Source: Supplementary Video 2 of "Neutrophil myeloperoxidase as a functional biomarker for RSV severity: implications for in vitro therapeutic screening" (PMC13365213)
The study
The authors compare blood neutrophils from infants with and without respiratory syncytial virus (RSV) bronchiolitis, and build a culture model of the human airway wall to study how neutrophils behave around RSV-infected epithelium, with and without antiviral drugs.

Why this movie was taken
It is the infected condition of a pair; Supplementary Video 1 is the mock-infected control. Primary human nasal epithelial cells, differentiated at an air–liquid interface on a porous membrane, were infected with GFP-tagged RSV (A2 strain) for about 24 h. Purified adult human neutrophils were then added to the basolateral side. Green: RSV-infected epithelial cells (GFP). Red: neutrophils. Uninfected epithelial cells are not labelled. Single panel, inverted Zeiss LSM 710 confocal, one image every 2 min for 1 h from neutrophil addition; 30 frames. No clock or scale bar is visible in the frames seen. The focal plane and whether the epithelium came from a child or an adult are not stated for this movie.

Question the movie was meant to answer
Over the first hour, where are neutrophils seen relative to infected cells, and does either population change?

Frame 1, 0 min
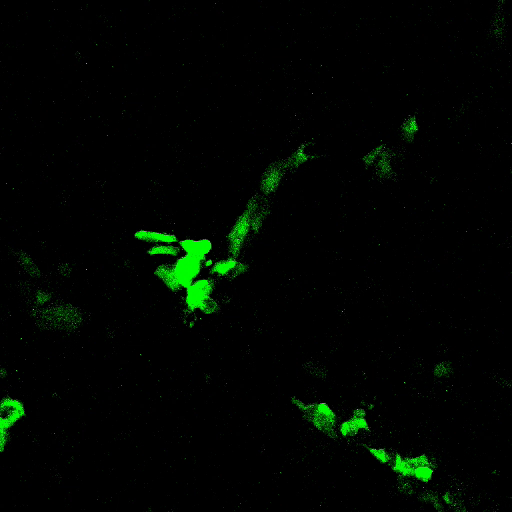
This model rebuilds the airway wall: nasal epithelial cells differentiated at an air–liquid interface face air on one side, with a porous membrane and medium standing in for the tissue and blood side. In other airway cultures RSV infects mainly ciliated cells and buds from their apical surface, while infected cells release chemokines such as CXCL8. Neutrophils can follow such cues through membrane pores and between epithelial cells, gripping them through integrins such as CD11b/CD18. Adding neutrophils basolaterally tests whether they reach infected cells within an hour, and whether either population then changes.

About a day after infection, RSV is expressing its genes in a minority of the labelled plane. GFP-positive cells sit in clusters and short chains, consistent with local spread between neighbours, though patchy initial infection could give the same pattern. GFP varies widely between cells, probably reflecting different stages of viral replication, with focal depth contributing. Several infected cells are elongated or irregular, and small GFP-positive fragments beside the central cluster may be shed pieces of damaged cells. The dark areas cannot be read as empty, because uninfected cells are unlabelled. No neutrophil is recognisable yet, so they have probably not reached this plane.

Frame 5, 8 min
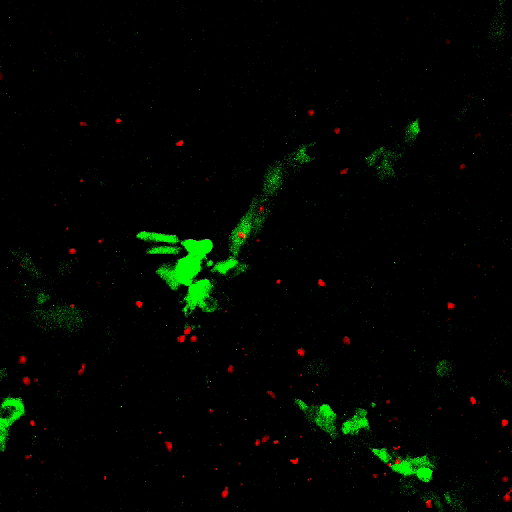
Neutrophils are now reaching the imaged plane across the whole field, which supports the earlier reading that they were absent from it at the start. A few small spots show by 2 min, many more by 4–6 min, and by 8 min there are dozens of compact bodies alongside smaller specks. Speck before body is what a neutrophil would give if it pushed a narrow leading edge through a membrane pore and then drew its cell body after it; cells settling or drifting into focus would look similar, and a single plane cannot separate the two.

Arrival is not confined to infected cells. Many neutrophils lie among unlabelled areas, more densely in the lower half, so a diffuse chemokine signal or uneven delivery is as likely as homing. Still, three gather beside the fragments at the central cluster's tip, and others overlap the infected chain, though overlap does not prove contact. The GFP-positive cells keep their brightness and arrangement, with no clear loss so far.

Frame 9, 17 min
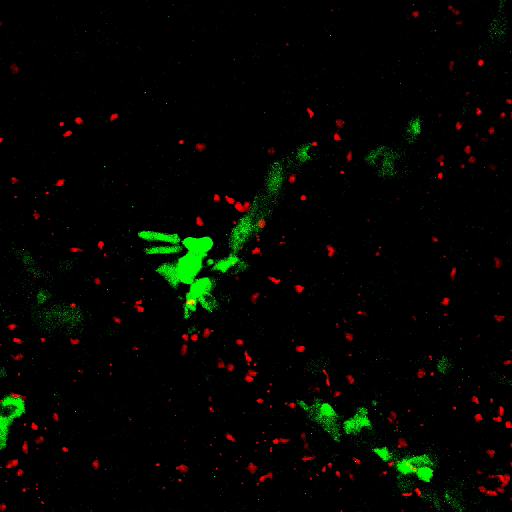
Neutrophils are still entering the imaged plane faster than they leave it, and some now behave like crawling cells. Their number has risen about threefold since 8 min, with many newcomers along the right side, and several are stretched, one drawn into a thin strand, as a neutrophil does when polarised or squeezing through a narrow gap. The clearest path runs from the trio beside the fragments. One cell appears to leave it, elongate at the infected cluster's tip and overlap that tip by 14 min, staying there at 17 min. About four body lengths in six minutes fits active crawling better than settling, though identity across 2-min gaps is inferred. The tip itself has lengthened toward the fragments since the start, so this infected cell is changing shape.

Neutrophil signal also lies over the bright infected cell of the lower group from 10 min, while the one over the infected chain at 8–10 min has left by 12 min, so contacts can be brief or sustained. Neutrophils gather by the fragments and in a short row along the chain's flank, suggesting local cues or adhesion. Yet they also cluster in unlabelled areas, including an arc near the lower right, so attraction to infection is not established. Infected cells largely keep their GFP, with no clear loss yet.

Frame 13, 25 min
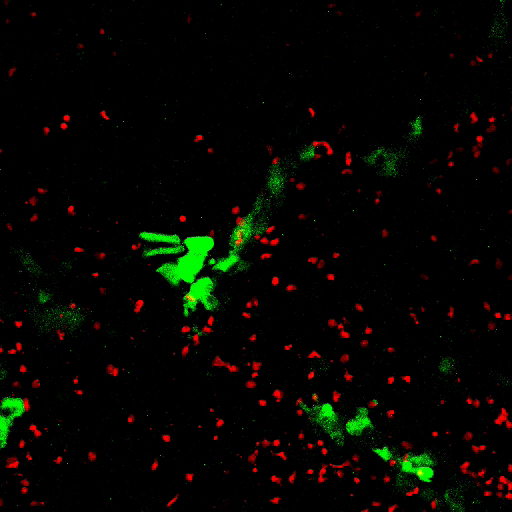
Neutrophils are now lingering at particular infected cells as well as still accumulating, mainly in the lower half. By 19 min one or two from the row flanking the infected chain have moved over a dim GFP-positive cell, and the overlap persists and lengthens along it through 25 min. The cluster's tip has stayed occupied since 14 min. Crawling cells that slow and stay this long are probably held by integrin adhesion, though a single plane cannot distinguish gripping a cell from passing above or below it. In the lower group, neutrophil signal moves onto a second bright infected cell by 21 min, while the left lobe of the first has drawn in to about half its starting area, an early shape change without disappearance.

About five neutrophils now surround the fragments, and several curve into a partial ring around a dark gap at the chain's upper end, perhaps tracing the border of an unlabelled cell. In contrast, the earlier arc in the lower right has dispersed, so not every gathering lasts. Longer stays near infection would suggest local retention, but many neutrophils remain elsewhere. Infected cells mostly keep their GFP, giving no sign of rapid killing.

Faint speckled signal fills the lower left at 21 min and is gone at 23 min, too brief for arrivals; it is probably neutrophils at another depth coming briefly into focus.

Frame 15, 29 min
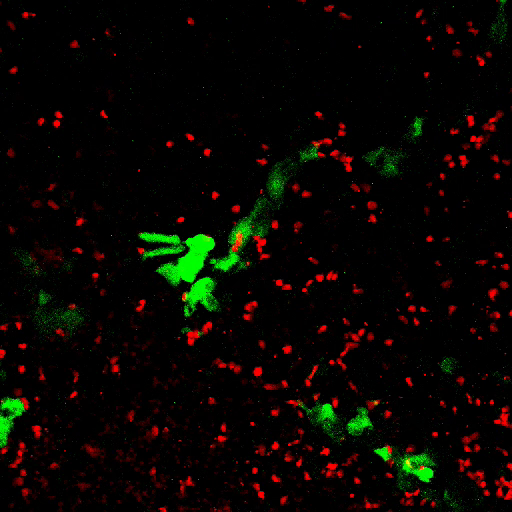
Neutrophils are now lining up in rows as they keep entering the plane, including the sparse upper right. Between the central cluster and the lower infected group, scattered cells at 25 min form several short chains by 29 min, some cells stretched end to end. Such lines fit neutrophils following one another or squeezing along shared paths, such as borders between unlabelled cells. In other tissues, neutrophils relay attraction with leukotriene B4, but crowding could also do this.

At the chain's upper end, neutrophils keep the ring around the dark gap and add a line trailing away from it, so this gathering is growing rather than dispersing. Four or five neutrophils have packed tightly over the GFP-positive fragments, leaving less of them visible; covering or uptake could explain this. The dim infected cell stays occupied, while the neutrophil at the cluster's tip has shifted to its edge. In the lower group neutrophil signal still overlaps both bright infected cells. No infected cell has disappeared.

Faint neutrophil signal appears across the lower left again, eight minutes after it did at 21 min, which points to a repeating focal shift bringing deeper or shallower cells into view. Part of the latest rise is therefore focal, although numbers are also higher than at 21 min, at the same stage of that cycle.

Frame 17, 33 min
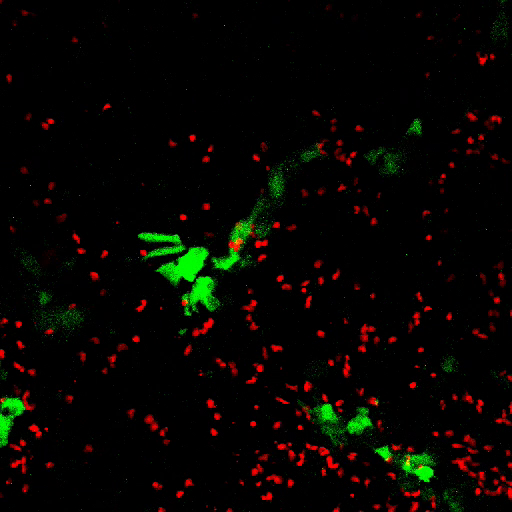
The central infected cluster has now lost one strongly GFP-positive part, the first clear loss. A rounded lobe, probably one infected cell, is present at 29 min, gone by 31 min and still absent at 33 min, while its neighbours keep their shape and brightness. It stayed visible through earlier focal shifts, so a general change of focus is unlikely. A small GFP-positive bead nearby is lost or merges with the adjacent infected cell in the same interval. The lobe may have detached, moved out of plane or burst and released its GFP. In a similar culture movie, a GFP-positive cell also disappeared as neutrophils crossed the epithelium (PMC11334017). Only slight neutrophil signal touched the lobe beforehand, so killing by neutrophils is not shown.

The dim infected cell stays occupied and gains another neutrophil at its upper end, whereas the earlier rows break into new small groups, so those lines were brief. The partial ring at the chain's upper end remains, though dimmer. Neutrophils thin and dim across the top but stay dense around the lower infected group. The faint lower-left signal fades by 31 min, and the top dims just as it did at 25 min, so both changes fit the recurring focal shift rather than departure.

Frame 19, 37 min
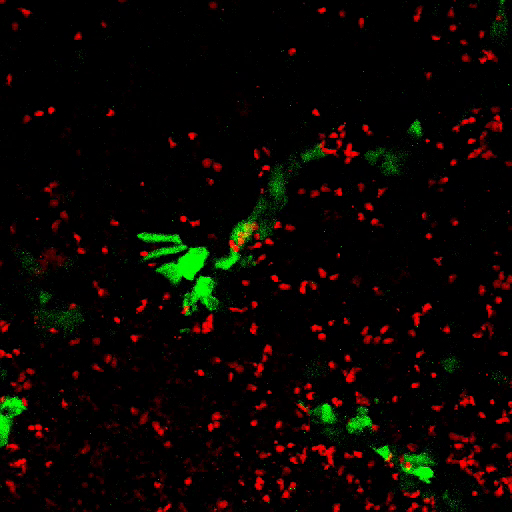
Neutrophils are now packing more densely around the infected chain rather than just passing it. At its upper end, the partial ring that has bordered a dark gap since 25 min brightens by 35 min and thickens by 37 min with more cells joining beside it. Holding one place for at least twelve minutes suggests a lasting local cue, perhaps chemokine from infected cells or attractants from neutrophils themselves, although that gap is unlabelled. On the dim occupied cell, neutrophil signal spreads further along the body and overlaps GFP more broadly, which fits cells flattening over it, crawling across it or lying just above or below.

The neutrophils packed by the fragments also stay put. The central cluster's lost lobe has not returned, but its remaining cells hold their GFP. The left lobe of the bright infected cell in the lower group has now drawn in to under half its starting area, with neutrophil signal over it. Dim GFP beneath another lower infected cell fades by 37 min, while its bright part persists; this dim part has also weakened at earlier matching moments of the focal cycle, so loss is not yet clear. Faint neutrophil signal reappears across the lower left, for the third time at about eight-minute spacing, so some of the apparent arrivals along the top are focal.

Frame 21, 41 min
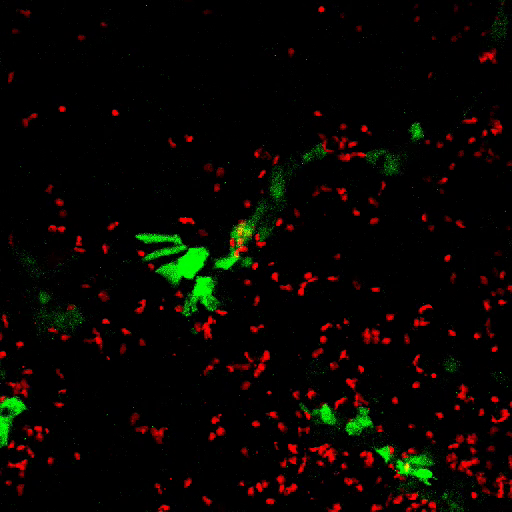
The neutrophil population is still growing slowly, even though fewer are visible than at 37 min. Neutrophils thin at lower left once the faint signal there vanishes at 39 min and dim across the top by 41 min, but this is the same focal dip seen at 25 and 33 min; compared with 33 min, at the matching stage, neutrophils cover about a third more of the plane. Continued arrival has therefore not stopped.

At the chain's upper end, part of the ring remains around the dark gap while neighbouring cells stretch into a row that bridges to the next GFP-positive cell, perhaps following an unlabelled cell's border. At the central cluster's tip, one neutrophil moves off as a stretched neighbour approaches from the opposite side and reaches the edge, which suggests turnover rather than permanent capture.

In the lower group, neutrophil signal still merges with the left lobe of the bright infected cell, and that lobe now pushes outward again after drawing in. Closer overlap, neutrophil uptake of GFP-positive material or stacking in depth could each produce the merging. The dim GFP beneath another lower cell has almost gone, although at 25 and 33 min, at the same focal stage, it was clear, so this part has been lost or has left the plane. The dim occupied cell stays covered, and the bright infected cells persist.

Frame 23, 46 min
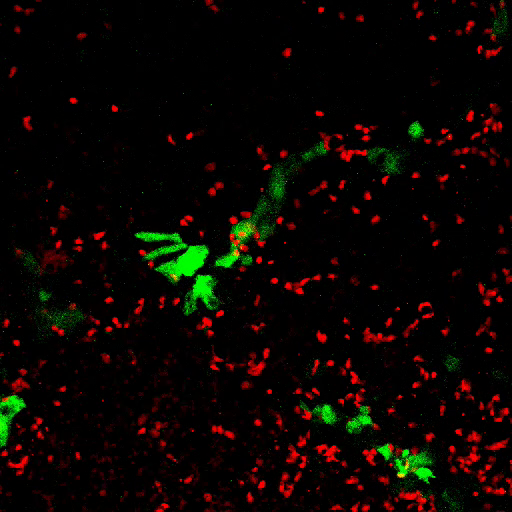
Neutrophils are now engaging infected cells more closely in several places while the infected cells themselves mostly hold on. In the lower group, neutrophil signal spreads through the bright infected cell as several overlapping streaks. Its left lobe has enlarged again, and a new GFP-positive lobe stands above its earlier outline by 46 min, so the cell is changing shape and is not merely masked. Neutrophils could be pushing into or between infected cells, or the infected cell may be moving by itself. At the central cluster, a neutrophil newly overlaps the lower edge of the wedge-shaped part from 43 min, and others collect at the ends of the rod-shaped infected cells.

The dim occupied cell stays covered: neutrophils shift between its body, margins and lower neck while GFP remains visible between them. Long occupation has therefore not destroyed it. By the fragments, the packed neutrophils thin out as the last faint GFP disappears, so uptake is possible but unproven.

Around a dark gap beside a very faint GFP patch, neutrophils curl into a near-ring. Neutrophils brighten along the top as faint signal returns at lower left, again eight to nine minutes after the last time, so focus inflates their number. A diffuse patch at left brightens with it, as at 37 min, and is probably cells out of focus.

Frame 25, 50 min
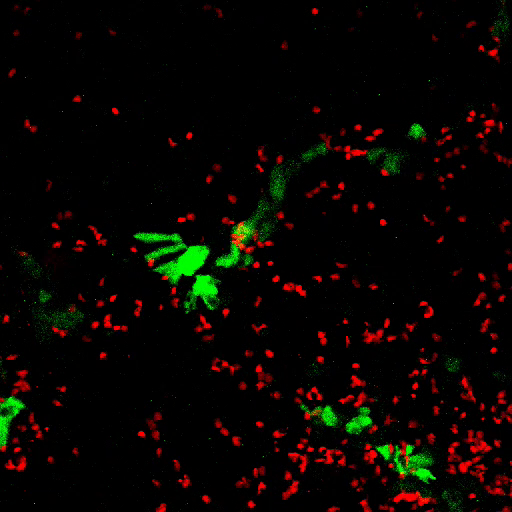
Neutrophils keep regrouping on infected cells, while the apparent thinning elsewhere follows the recurring focal dip. The top loses cells from view, but density around the lower group does not fall, and the plane as a whole is more covered than at the matching moment at 41 min. On the dim occupied cell, neutrophils pack toward one side by 50 min, yet its GFP body and the infected chain remain. Continuous cover with changing positions fits crawling cells held nearby better than a single destructive attack.

In the lower group, neutrophil signal now runs as a narrow streak between separated GFP lobes of the bright infected cell. The upper lobe stands taller and the left lobe thins by 50 min, while total GFP in the group does not fall. Neutrophils may be squeezing between lobes of a deforming cell, or filling space it leaves. A dense band packs just below, and overlap with the thin extension of a nearby infected cell becomes stronger from 48 min.

At the central cluster, the neutrophil at the wedge's lower edge remains, more gather along the rods, and the lower cell's left extension is shrinking. This contact with the brightest cluster is therefore lasting. The near-ring opens into an arc, and the diffuse left patch fades together with the faint lower-left signal, favouring out-of-focus cells over spilled dye.

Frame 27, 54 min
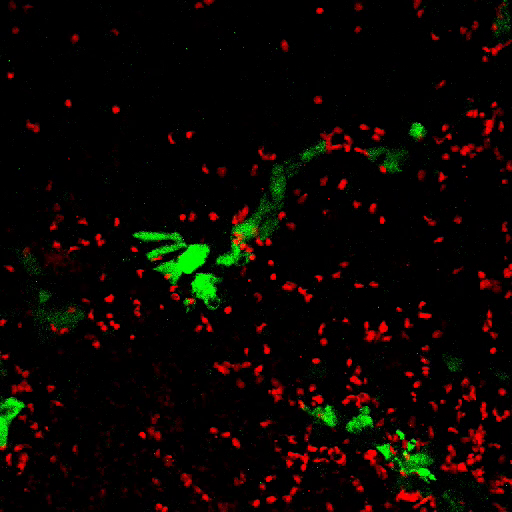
Neutrophils are now associated with marked deformation of the bright infected cell in the lower group. Its upper lobe stretches outward at 52 min, and by 54 min separate-looking GFP-positive pieces lie well beyond its earlier edge, with neutrophils among them, while the left lobe thins to scattered signal. Masking alone cannot put GFP in new places, so the cell, or material from it, has moved. Total GFP in the group does not fall, so the pieces may be parts of one irregular arm that dips out of the plane, or true fragments. Neutrophils may be prying infected material apart, but a cell already dying from RSV could also do this. The neighbouring bright cell pushes out a rounded bulge, perhaps a bleb.

The central cluster's lower cell changes too: its left extension has shrunk to a fragment touched by a neutrophil, while the hollow outline of its other extension, faintly present from the start, becomes clearer. Neutrophils remain at the wedge's edge and along the rods. On the dim occupied cell, neutrophils shift position by 54 min, leaving more of an intact GFP body exposed but still covering one side. At the chain's upper end, neutrophils again close a ring around the dark gap.

Faint lower-left signal and the diffuse left patch return together, on the same eight-minute rhythm, again favouring out-of-focus cells.

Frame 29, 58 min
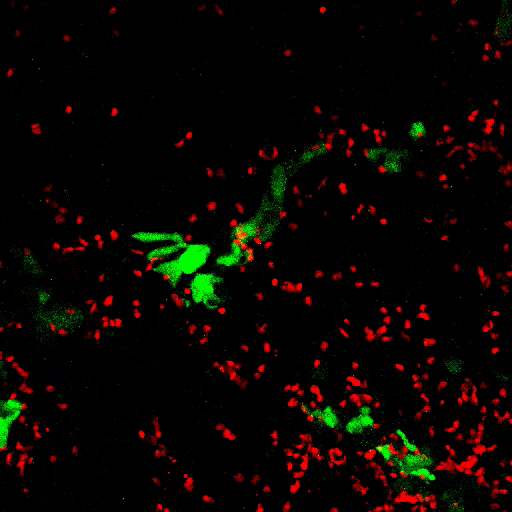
Neutrophils stay pressed around the bright infected cell in the lower group, whose GFP now forms one continuous arm. The two pieces seen at 54 min are joined as a bar by 56 min, and by 58 min this is a thin strand with a thicker base beside the cell body. A deformed arm passing in and out of the plane explains this better than separate fragments. Neutrophils fill the cleft between this arm and the wedge-shaped infected cell to its left, and others lie between the arm's base and the body, which fits crawling cells wedging infected material apart, though the infected cell could be changing shape itself.

The dim occupied cell remains covered along one side, with its GFP still visible after almost forty minutes of continuous contact. At the central cluster, neutrophils stay along the rods and at the wedge's edge, while only a small remnant of the lower cell's left extension is left. The ring at the chain's upper end opens and scatters into single cells.

The faint lower-left signal fades and the top thins, as at 33, 41 and 50 min, so that thinning is focal. After nearly an hour, neutrophils are abundant and most labelled infected cells remain, but one lobe has been lost and several cells have changed shape.

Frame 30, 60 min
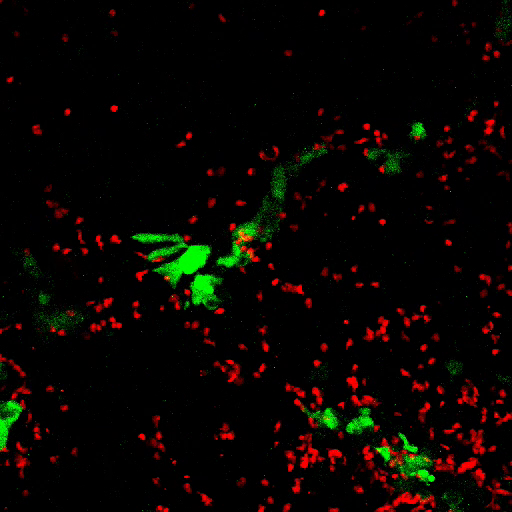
Neutrophils end the hour still moving around infected cells that mostly persist. In the lower group, they remain in the cleft of the bright infected cell, whose thin arm keeps its thicker base and is only slightly shorter, with neutrophil signal between that base and the cell body. The arm has kept changing shape since 56 min without being lost, which fits a living or slowly dying cell being deformed better than rapid killing. Nearby, a near-ring of neutrophils opens into an arc within 2 min, while the dim occupied cell keeps both its neutrophils and its GFP. The central cluster is little changed over the last 2 min, and neutrophils still lie along its rods and wedge.

Over the hour, neutrophils filled a plane where none was recognisable at first, with sustained contact at some infected cells but many cells elsewhere. One infected lobe and some dim GFP were lost, the cluster's lower extension shrank, and others deformed. The movie shows association, not cause: RSV damage, neutrophil force and focal depth remain entangled in one plane.

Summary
RSV-infected airway epithelial cells express viral GFP, and neutrophils added on the basolateral side can respond to epithelial chemokines and crawl using integrins; neither signal nor adhesion was measured here. At 0 min, infected cells form clusters and chains with no recognisable neutrophils. Neutrophils appear within minutes, number dozens by 8 min and accumulate strongly until about 46 min, after which growth is slight. A focal shift recurring about every 8 min, also present in the mock movie, makes numbers rise and fall across the top and lower left, so only moments at the same stage can be compared. One plane cannot show whether cells crossed the membrane or the epithelium.

Neutrophils gather, stretch, form brief rows and disperse. From 19 min to the end they continuously occupy a dim infected cell that keeps its GFP, and from 10 min they repeatedly overlap the bright cells of the lower group. The central cluster loses one bright lobe between 29 and 31 min, and dim GFP beneath a lower cell is lost from view by 41–43 min. In the lower group, one bright cell draws in until 37 min, re-expands by 48 min and extends an arm by 60 min. Most infected cells persist, so widespread rapid killing is not seen.

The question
Partly answered. Neutrophils go from none recognisable (0 min) to abundant (25, 37 min) and remain so at 60 min. They lie against or over infected cells, notably the dim chain cell (25–60 min) and the lower group (12, 50, 60 min), but also across unlabelled areas. About a fifth to a quarter lie within two neutrophil widths of infected cells, no more than when the same pattern of neutrophils is shifted at random, so overall homing to infected cells is not shown. Infected cells mostly persist; one lobe is lost (present at 29 min, absent from 31 min), fragments and some dim GFP disappear, the cluster's lower extension shrinks (46–56 min) and some cells deform.

In the mock movie neutrophils arrive just as quickly and also favour the lower half. Counts are similar at 25 min (172 infected, 162 mock) and higher with infection at 58 min (242 against 204), but this is one field each. Earlier work in this type of culture found more adhesion and more epithelial loss when neutrophils met RSV-infected cells (PMC7406857, PMC7307165). Whether neutrophils cause the losses here needs replicate fields, neutrophil-free infected cultures and depth information.

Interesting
1. GFP brightness does not predict neutrophil occupancy: a dim chain cell and a bright cell in the lower group are both occupied for much of the hour, while the brightest cluster has mainly edge contacts, growing along its rods after 43 min. Stress or adhesion signals such as ICAM-1 may matter more than viral expression. Moderately sure of the pattern, unsure of the cause; test with z-stacks, tracking, ICAM-1 staining and blockade of LFA-1, which reduced adhesion and damage in related cultures (PMC7406857).

2. The lower group's bright cell changes shape repeatedly and grows an arm as neutrophils occupy its cleft (46–60 min), while the group's total GFP does not fall. Neutrophils may be wedging cells apart, or the infected cell may be moving or dying. The shape change is fairly certain, the force is not; test with membrane and death dyes in 3D, with and without neutrophils.

3. Neutrophils form rings around dark gaps; the one at the chain's upper end lasts, in whole or part, from about 25 to 56 min. Similar rings form in the mock movie, so infection is not required. They may trace unlabelled cells or relay leukotriene B4; related work suggests that clustering is driven by neutrophils themselves (PMC11334017). Fairly sure of the pattern, low confidence in the cause; test with junction labelling, LTB4-receptor blockade and comparison with randomised positions.

